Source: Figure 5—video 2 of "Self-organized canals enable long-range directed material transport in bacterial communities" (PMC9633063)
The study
The authors grow colonies of the bacterium Pseudomonas aeruginosa on soft agar plates, study how fluid, cells and other material move inside them, and test what this means for a competing species, Staphylococcus aureus.

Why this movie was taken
It is part of the co-culture experiments. The two species were inoculated at different sides of an agar plate and kept at 30°C for about 20 h, until P. aeruginosa branches were approaching the S. aureus colonies. P. aeruginosa is PA14 flgK::Tn5 (no flagellar motility, type IV pili functional); it carries no stated fluorescent label and is seen by phase contrast (grey). S. aureus expresses GFP constitutively (green); the authors use total GFP fluorescence as a measure of its biomass. Green is shown with logarithmically transformed pixel values, so brightness is not linear. One field, fluorescence laid over phase contrast. The printed clock (hh:mm) runs from 00:00 to 02:00; zero is full contact between P. aeruginosa and the S. aureus colony near the centre. Scale bar 1 mm.

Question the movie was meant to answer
What happens to each S. aureus colony over time when it meets the P. aeruginosa colony, and is it the same for all of them?

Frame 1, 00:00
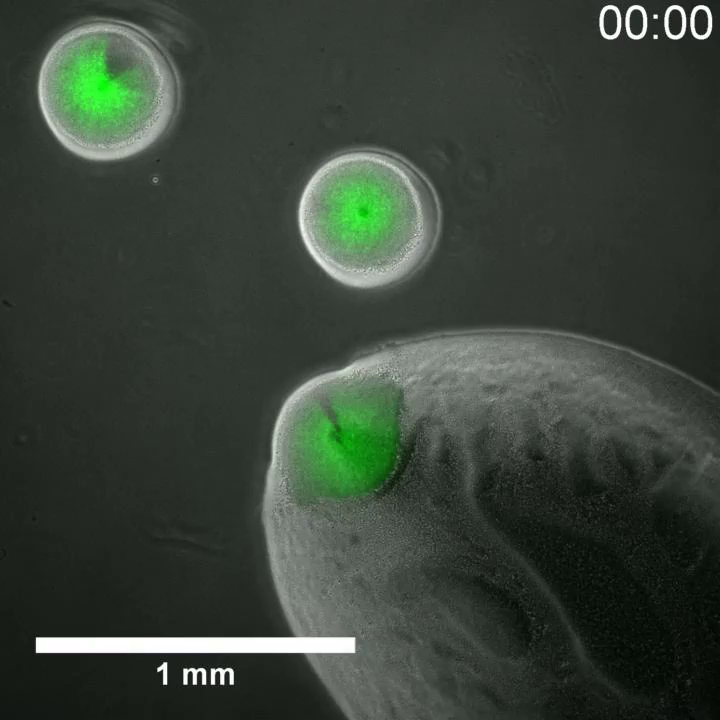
Two species are meeting on soft agar. The *P. aeruginosa* colony advances as a dense branch. It lacks flagellar motility, so it probably spreads by growth, pilus-driven twitching and surfactant-assisted fluid flow. In other work it harms *S. aureus* with secreted products such as HQNO, pyocyanin, rhamnolipids and the staphylolytic protease LasA. *S. aureus* is non-motile and grows as compact mounds, and its constitutive GFP reports biomass, brightest toward the thick colony centres. The experiment asks whether a mound is displaced, dispersed or lysed on contact, and whether its fate depends on where and how *P. aeruginosa* reaches it.

Three *S. aureus* colonies now sit at different stages of exposure. One is embedded in the branch edge, still a compact GFP-positive mass, with a sharp boundary facing the *P. aeruginosa* interior and a bulge in the branch outline around it. Contact alone has therefore not yet removed it. The second lies roughly 0.2 mm ahead of the front, and the third much farther away. Both remain round with intact rims, so they serve as not-yet-contacted comparisons, although diffusible products may already reach them. The far colony's GFP-poor wedge is probably a sector of weakly expressing descendants, since its outline is undamaged. Curved ridges bordering darker zones inside the branch suggest uneven internal structure, possibly including fluid paths, but one frame cannot show flow.

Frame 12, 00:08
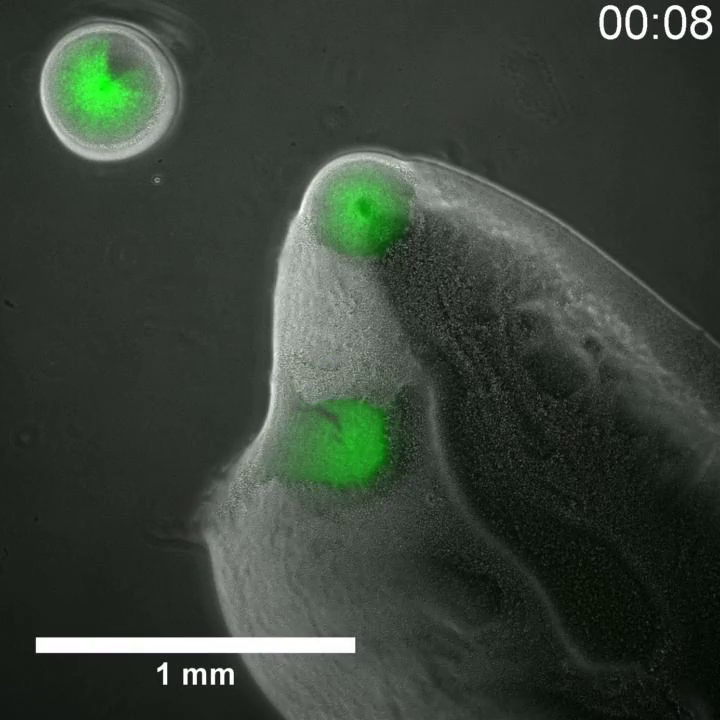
*P. aeruginosa* reaches the second *S. aureus* colony in an abrupt jump, probably because two wet films merged. Over the first four minutes its front creeps about 0.1 mm. It then bridges the remaining gap within two minutes through a smooth, concave neck, and by 00:08 the branch outline wraps the mound. Growth or twitching is unlikely to carry a front that fast. More likely, surfactant-rich fluid met the wet margin of the mound and surface tension pulled liquid and suspended cells across. The dark granular zone that appears in the neck and widens back into the branch fits such a stream, though flow itself is not resolved.

The second colony stays anchored but loses its bright rim on the contacted side, where its GFP-positive mass now ends sharply, suggesting that peripheral cells are eroded or buried. The first colony shrinks modestly, mainly along the edge facing the second, and keeps a dense core. The uncontacted third colony is unchanged, so contact matters more than diffusible products on this timescale.

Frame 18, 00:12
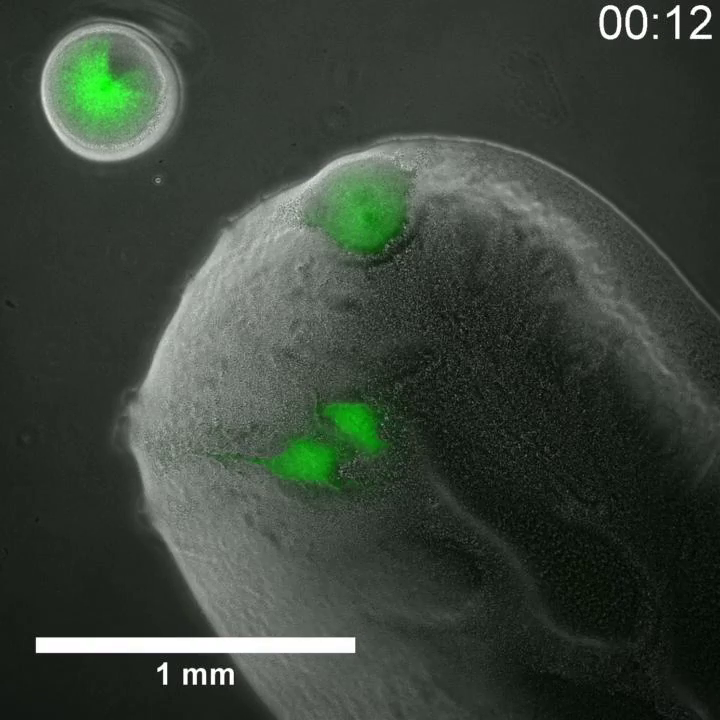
The moving *P. aeruginosa* film is now pulling the first *S. aureus* colony apart. At 00:10 its GFP-positive mass draws out a tail toward the nearest advancing edge, while a notch opens on the side facing the branch interior. By 00:12 the notch has cut through, probably meeting the older crack, and two dense fragments remain within the original footprint as the tail thins. Directed streaming fits drag from outward flow on a cohesive, partly anchored mound better than uniform lysis. The trail probably carries detached cells, though some killing cannot be excluded.

The likely driver is the branch filling its concave flank: the edge beside this colony advances roughly 0.35 mm in four minutes, and the ridge separating the dark interior from the paler film fades nearby, suggesting that interior material is moving outward.

The second colony dims and grows a short point toward the expanding flank, but stays whole. The uncontacted third is unchanged, so contacted colonies do not all respond alike.

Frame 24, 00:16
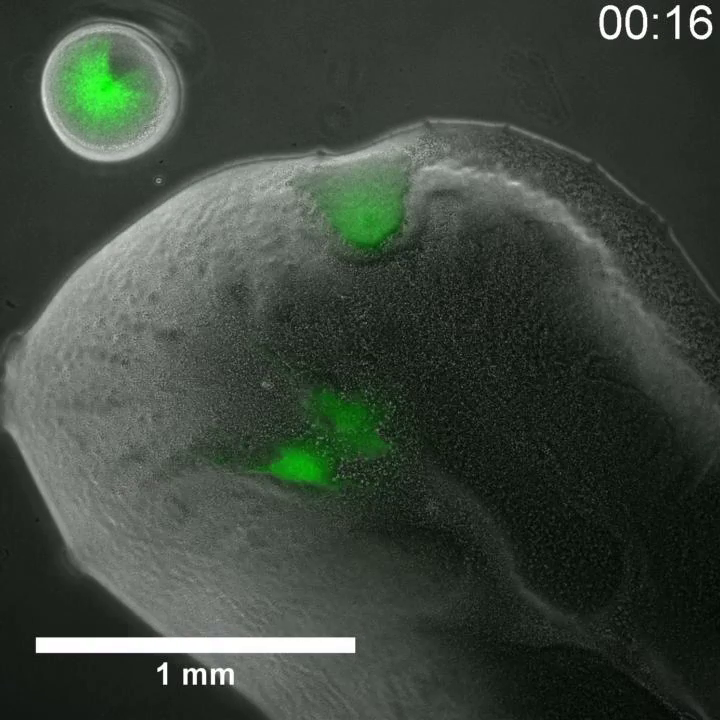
The *P. aeruginosa* film keeps surging outward, and one piece of the first *S. aureus* colony starts to come apart within it. The nearest tip advances about 0.4 mm in four minutes, too fast for growth or twitching, while the dark granular interior spreads outward around both fragments. The fragments barely move, so the mound base still seems to grip the agar. Between 00:14 and 00:16 the fragment nearer the second colony loses its sharp outline, spreading and dimming. That fits cells loosening into the suspension, although lysis could add to the loss. The other fragment shrinks but stays compact, and its tail becomes shorter and more diffuse.

The second colony appears to pin the advancing edge, which dents there while bulging past on both sides. Its GFP signal fades into a fan toward that edge but ends sharply inward, suggesting erosion or smearing along the flow.

The third colony remains intact even though the front has closed to roughly 0.15 mm, which further supports contact as the trigger.

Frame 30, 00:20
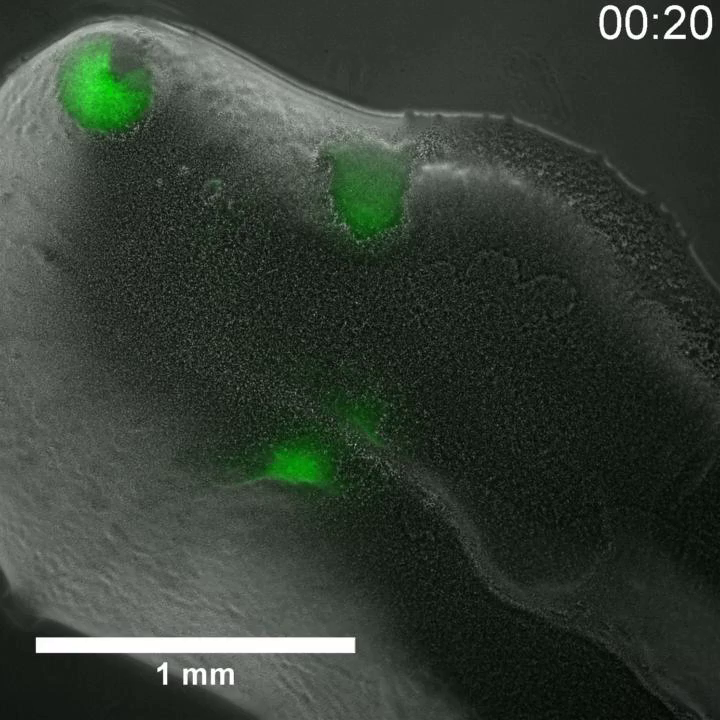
The *P. aeruginosa* film captures the third *S. aureus* colony in the same two-step way as the second. The front creeps until it touches the colony's rim at 00:18, then engulfs the whole mound within two minutes. Meanwhile the dark granular interior extends to the colony's base and the edge behind it turns concave, again suggesting fluid drawn through merged wet films. The third colony loses its bright peripheral rim, perhaps partly because its meniscus disappeared, but its GFP-positive core stays put. Its wedge keeps its orientation, so the core neither slides nor rotates, and contact does not immediately disperse it.

The looser fragment of the first colony fades to a small remnant. A GFP-positive clump lies outward of it at 00:18, and a similar faint clump with diffuse haze appears nearer the third colony at 00:20. This favours transport of loosened cells, though lysis may contribute. The other fragment remains compact. The second colony dims further and its broad outward fan collapses into a narrower block, while the centre of its GFP-positive mass shifts about 0.05 mm outward during the same surge. Its grip on the agar is therefore probably failing in part, or its inner side is being stripped faster than its outer side.

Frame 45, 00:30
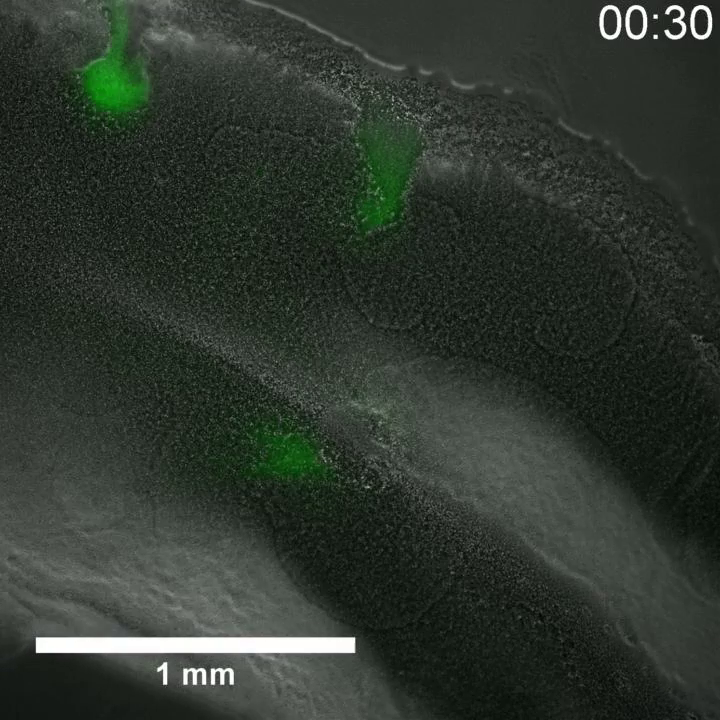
The third *S. aureus* colony begins to lose GFP-positive mass as soon as it is engulfed, and takes on a drawn-out shape several minutes later. Its signal falls steadily after 00:20 as the granular *P. aeruginosa* interior closes around it. Between 00:26 and 00:28 the flank beside its wedge draws out into a narrow GFP-positive tail toward the outer edge of the branch. By 00:30 the wedge is gone, but a bright core still sits at the old base. As with the first colony, the tail fits drag from outward flow better than lysis in place, although lysis could share in the early dimming.

The second colony shifts about another 0.05 mm outward and stretches by 00:24, losing most from the flank facing the third colony, then nearly holds its place. The first colony's looser fragment nearly vanishes, and its compact one blurs after 00:26 as granular material surrounds it. Faint GFP haze spreads through the film between the colonies while the bare agar stays dark, suggesting dispersed cells or released GFP.

*P. aeruginosa* also begins to reorganise: the ridge lengthens between bands running along the branch, and a smooth pale zone advances beside it from the branch base. These may be separate flow lanes, but their flow is not resolved, and the leading tip has now left the field.

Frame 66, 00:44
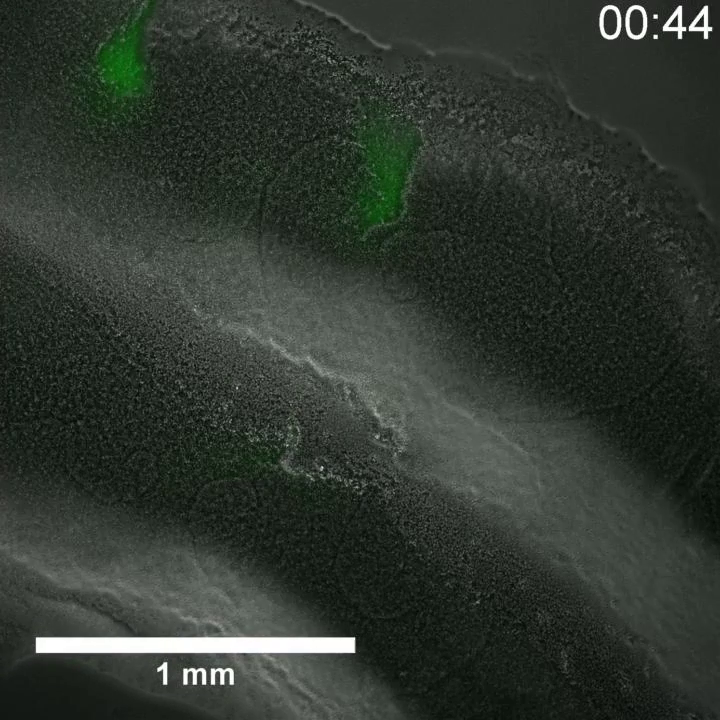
The first *S. aureus* colony's last compact fragment now breaks down and is almost gone. Its GFP signal drops steeply from 00:30 to 00:38, then slowly to a faint haze trailing along the dark granular band. The fragment is lost mainly from its side toward the branch base, so what remains recedes by about 0.1 mm in the direction of the branch tip. No thick tail carries the mass away, so loosening of its base-facing side into the *P. aeruginosa* suspension and lysis both remain plausible. A curved refractile edge persists on one side of its footprint, possibly compacted cells or debris that resist removal.

The visible flank of *P. aeruginosa* advances only about 0.06 mm in 14 minutes, so this loss does not need a surge of the edge nearby, though the leading tip is out of view and may still be drawing material forward. The pale strip between the dark bands lengthens forward along the branch, past the first colony's footprint, and gains a sharp margin. It could be denser material separating channels of mobile fluid, but motion within the bands is still unresolved.

The third colony narrows into its tail, which tilts toward the second colony's side, and its inner margin retreats outward. The second colony barely changes, so contacted colonies disappear at very different rates.

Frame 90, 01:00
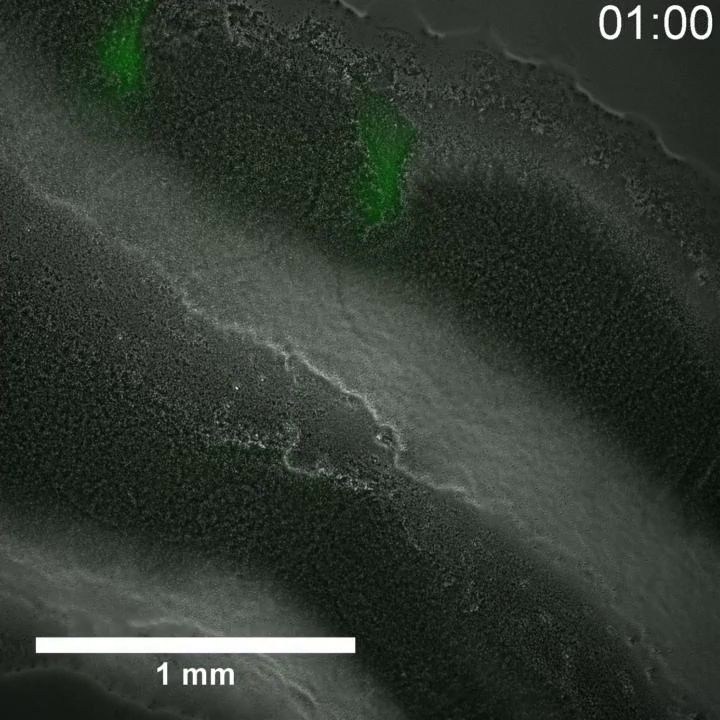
The third *S. aureus* colony continues to wear away, while the second resists. The third colony's compact core dims and breaks into a granular, narrowed streak, and its inner margin retreats outward, so the mound no longer fills its old base. This fits cells loosening from the inner side and being carried off, although lysis may contribute. The second colony loses little GFP but stretches slightly outward, so its remaining core is probably more cohesive or better sheltered. Faint GFP speckle persists in the granular band between the two. The first colony's last haze is almost gone, but its refractile edge remains.

*P. aeruginosa* now reorganises inside the branch more than its visible flank expands: that edge gains only about 0.05 mm, while the pale strip's sharp margin extends roughly 0.6 mm farther forward, toward the branch tip. Growth alone is unlikely to build a boundary that quickly. In other work, rhamnolipid gradients are proposed to drive surface-tension flow from the colony centre to its front (PMC10540860). Such flow and its shear could separate mobile from more cohesive material here, and the forward spread fits that direction, though these frames do not resolve flow or show which band moves faster.

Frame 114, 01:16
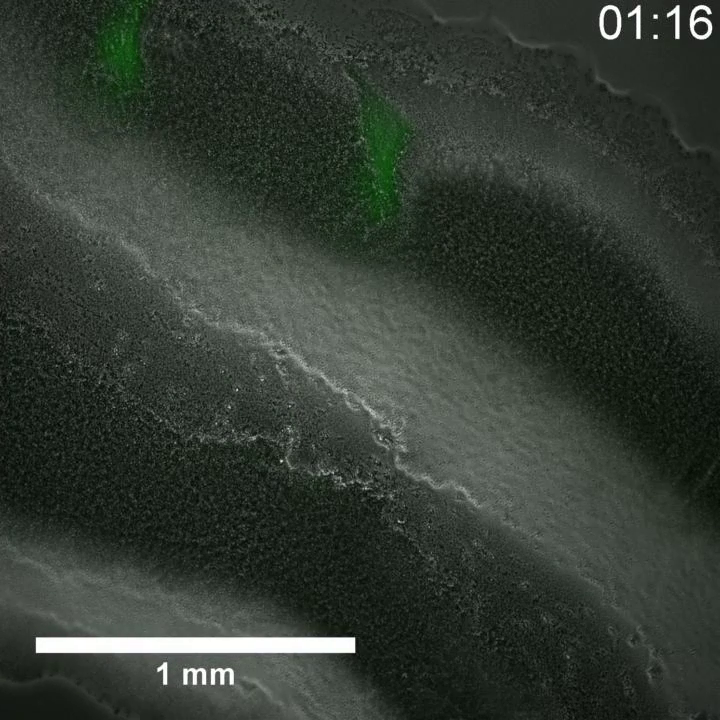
*P. aeruginosa* continues to partition its interior, while both remaining *S. aureus* colonies largely hold their mass. A second boundary grows forward, toward the branch tip, from the refractile edge at the first colony's footprint. It becomes a faint, granular line extending roughly half a millimetre, separating the dark granular band from a paler, flecked zone beside the older ridge. The ridge itself stays in place. Because the new line runs well beyond the footprint, leftover *S. aureus* debris cannot explain the whole edge. The footprint may instead have seeded a boundary between regions of different flow or cell density. In a branch of the same strain growing alone, a developing canal also shows a flecked zone with scalloped margins spreading toward the tip, so this zone may be an incipient canal. Flow is not resolved here.

The visible flank gains only about 0.05 mm. The second colony, flanked by dark granular zones, pinches at its waist and stretches about 0.03 mm outward, and by 01:08 a thin, faintly GFP-positive streak clearly leaves its outer tip. Its total signal hardly changes, which fits drawing-out of a cohesive core better than lysis. The third becomes slightly dimmer and streakier. Their persistence long after the first colony disappeared reinforces that contact does not set a uniform fate.

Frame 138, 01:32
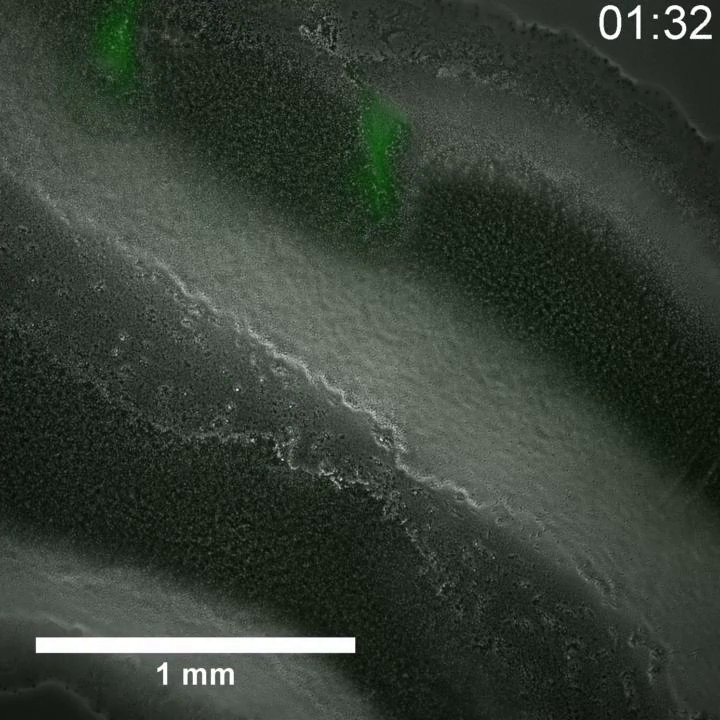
*P. aeruginosa* now consolidates its internal partitions, and the two remaining *S. aureus* colonies barely change. The long ridge becomes straighter and more continuous without shifting much. The newer boundary stays fixed at the first colony's footprint, where a beaded line also becomes clearer on its other side, toward the branch base. The flecked material between these boundaries keeps its recognisable spots, so at least the layer carrying them is stationary. Those spots may be cells or matrix stuck to the agar, and fluid could still pass over them. The neighbouring dark band also keeps much of its grain from one image to the next, so stability alone does not show which region is cohesive and which is mobile.

The second colony, between the two dark granular zones, keeps the faint streak at its outer tip and stays thin at its waist without a clear loss of GFP. The third narrows a little. Any shedding or lysis is now slow, although the logarithmic GFP display may understate biomass loss.

The visible flank gains only about 0.05 mm, while coarse clumps become more conspicuous in the film behind it. These are perhaps aggregated cells or matrix, and their lack of clear GFP gives no sign that they are *S. aureus* fragments.

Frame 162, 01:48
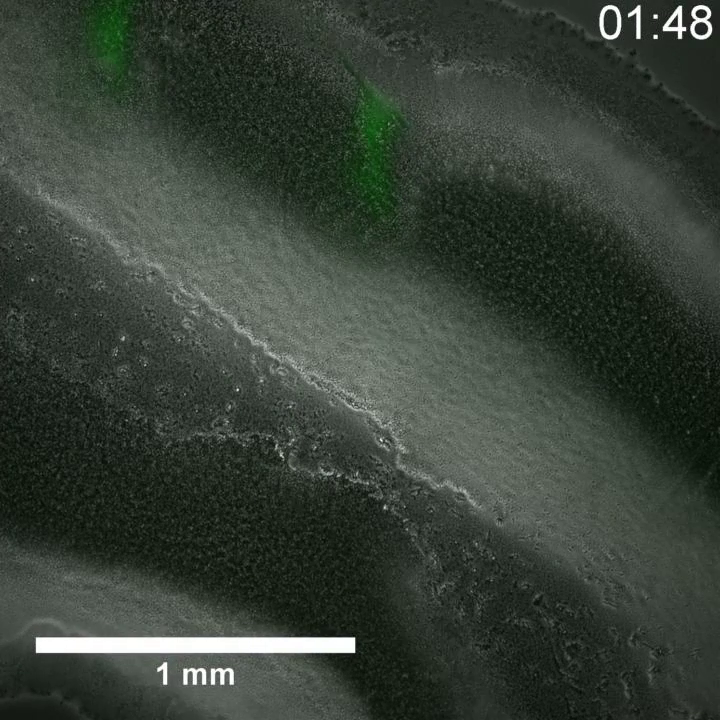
The second *S. aureus* colony is still being drawn outward more than it is being destroyed. It lies between the dark granular zones, where its outer tip extends about 0.03 mm toward the advancing edge, its outer shoulder shrinks, and its inner end fades slightly outward. Its faint GFP-positive streak becomes smoother and more distinct. Its total GFP signal stays nearly level, so stretching of a cohesive core by slow outward creep of the film probably explains the change. A few loosened cells or released GFP may be leaving along the streak. The third colony shifts slightly, with little loss in the part still in view. Limited lysis remains possible in both.

*P. aeruginosa* gains only about 0.05 mm at its visible flank, but its interior keeps reorganising. Coarse clumps just outward of the streaked colony give way to a smoother lane, as if displaced or dispersed. The long ridge persists through its middle, but its end toward the branch base breaks into scattered clumps, and a paler strip opens beside the newer boundary there. The partitions are therefore partly remodelled rather than fixed, perhaps because fluid erodes and reshapes cohesive material, although the flow itself is not resolved.

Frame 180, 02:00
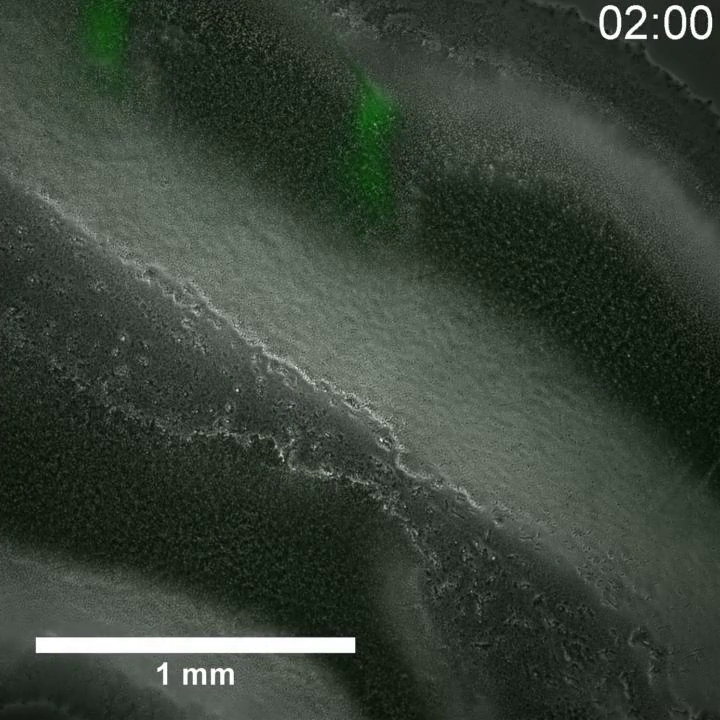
Both remaining *S. aureus* colonies survive to the end as stretched, outward-shifted remnants whose GFP signal has almost levelled off. The second, between the dark granular zones, loses a little more of its outer shoulder, keeps its faint outward streak and lengthens slightly without clear loss of signal. The third dims a little, partly because more of it passes beyond the field edge. Their inner margins now lie roughly 0.15 mm outward of where they began, so neither mound has simply stayed fixed to the agar. This fits slow outward creep of the film with little continued shedding or lysis, in contrast to the first colony's loss, which was nearly complete by 00:44. All three colonies were engulfed, so their different fates probably reflect local flow, attachment and cohesion as well as *P. aeruginosa* products. Logarithmic GFP may make the survivors look larger in biomass than they are.

*P. aeruginosa* still creeps outward at its visible flank, while its interior partitions largely persist. The beaded boundary at the first colony's footprint keeps its course and extent, and the pale strip beside its branch-base end sharpens. Dense cells or matrix may be gathering there, although the flow remains unresolved.

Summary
*P. aeruginosa* lacks flagellar motility, so its rapid spread probably relies on surfactant-assisted fluid flow. At 00:00 its branch surrounds the first *S. aureus* colony, which is still compact. The film then engulfs the second colony by 00:08 and the third by 00:20, each in an abrupt jump. The first colony splits by 00:12, one fragment loosens by 00:16, and its GFP signal is nearly gone by 00:44. The third colony stays intact until it is engulfed, loses GFP from then on, and draws out an outward tail by 00:30.

The visible flank of the branch slows from about 00:20, and the leading tip leaves the field. *P. aeruginosa* then sorts into dark granular bands and paler strips whose sharp margins grow forward, toward the tip, and last to 02:00. The second and third colonies persist as narrowed remnants centred about 0.2 mm outward of their original positions, while landmarks beside the first colony's footprint have not moved. The second shifts mostly during the surge from 00:16 to 00:24, then stretches slowly. After about 01:08 the GFP signal of both remnants nearly levels off. Displacement, stretching and detachment by flow probably contributed to these changes, and lysis may have too.

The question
The movie answers this partly. Every contacted colony loses compact GFP-positive mass, but the outcomes differ. The first fragments (00:12 to 00:16) and is almost eliminated by 00:44. The second loses its rim, dims mostly before 00:24 and is drawn outward, yet remains at 02:00. The third is intact at 00:16, loses most of its displayed signal between engulfment and 01:00, and also leaves a remnant at 02:00. So the fates clearly differ within this window.

The cause is not shown. Flow is unresolved, GFP loss cannot separate transport from killing, and only three colonies were followed, with different contact times. Logarithmic display hides true biomass, and the field edge cuts off the third colony from about 00:28.

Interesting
1. Abrupt capture (00:04 to 00:08; 00:18 to 00:20). The wet margins of the colonies may merge with the film, so capillarity pulls *P. aeruginosa* around them. Confidence is moderate. Test with inert wet droplets or beads, drier agar and faster imaging.

2. Persistent internal bands (00:44 to 02:00). A flecked strip with scalloped margins spreads toward the tip, resembling a developing canal in a branch of the same strain growing alone. It may carry fluid and secreted products, but stable grain on both sides leaves open which band is mobile. Confidence that the bands exist is high, that they carry flow low to moderate. Track fluorescent beads or sparsely labelled cells, and compare a rhamnolipid-deficient mutant with and without added surfactant.

3. Fast elimination beside outward-displaced survivors. Local shear, exposure to lytic products or colony cohesion could explain this. Pilus-driven invasion is another candidate: in microcolony co-cultures, type IV pili were needed to invade and disrupt *S. aureus*, whereas HQNO, siderophores and LasA were not (PMC11389416). Confidence in the difference is high, in any one cause low. Add a dead-cell dye, measure linear GFP, compare *pilA*, *lasA* and HQNO mutants, and apply cell-free flow at matched speed.

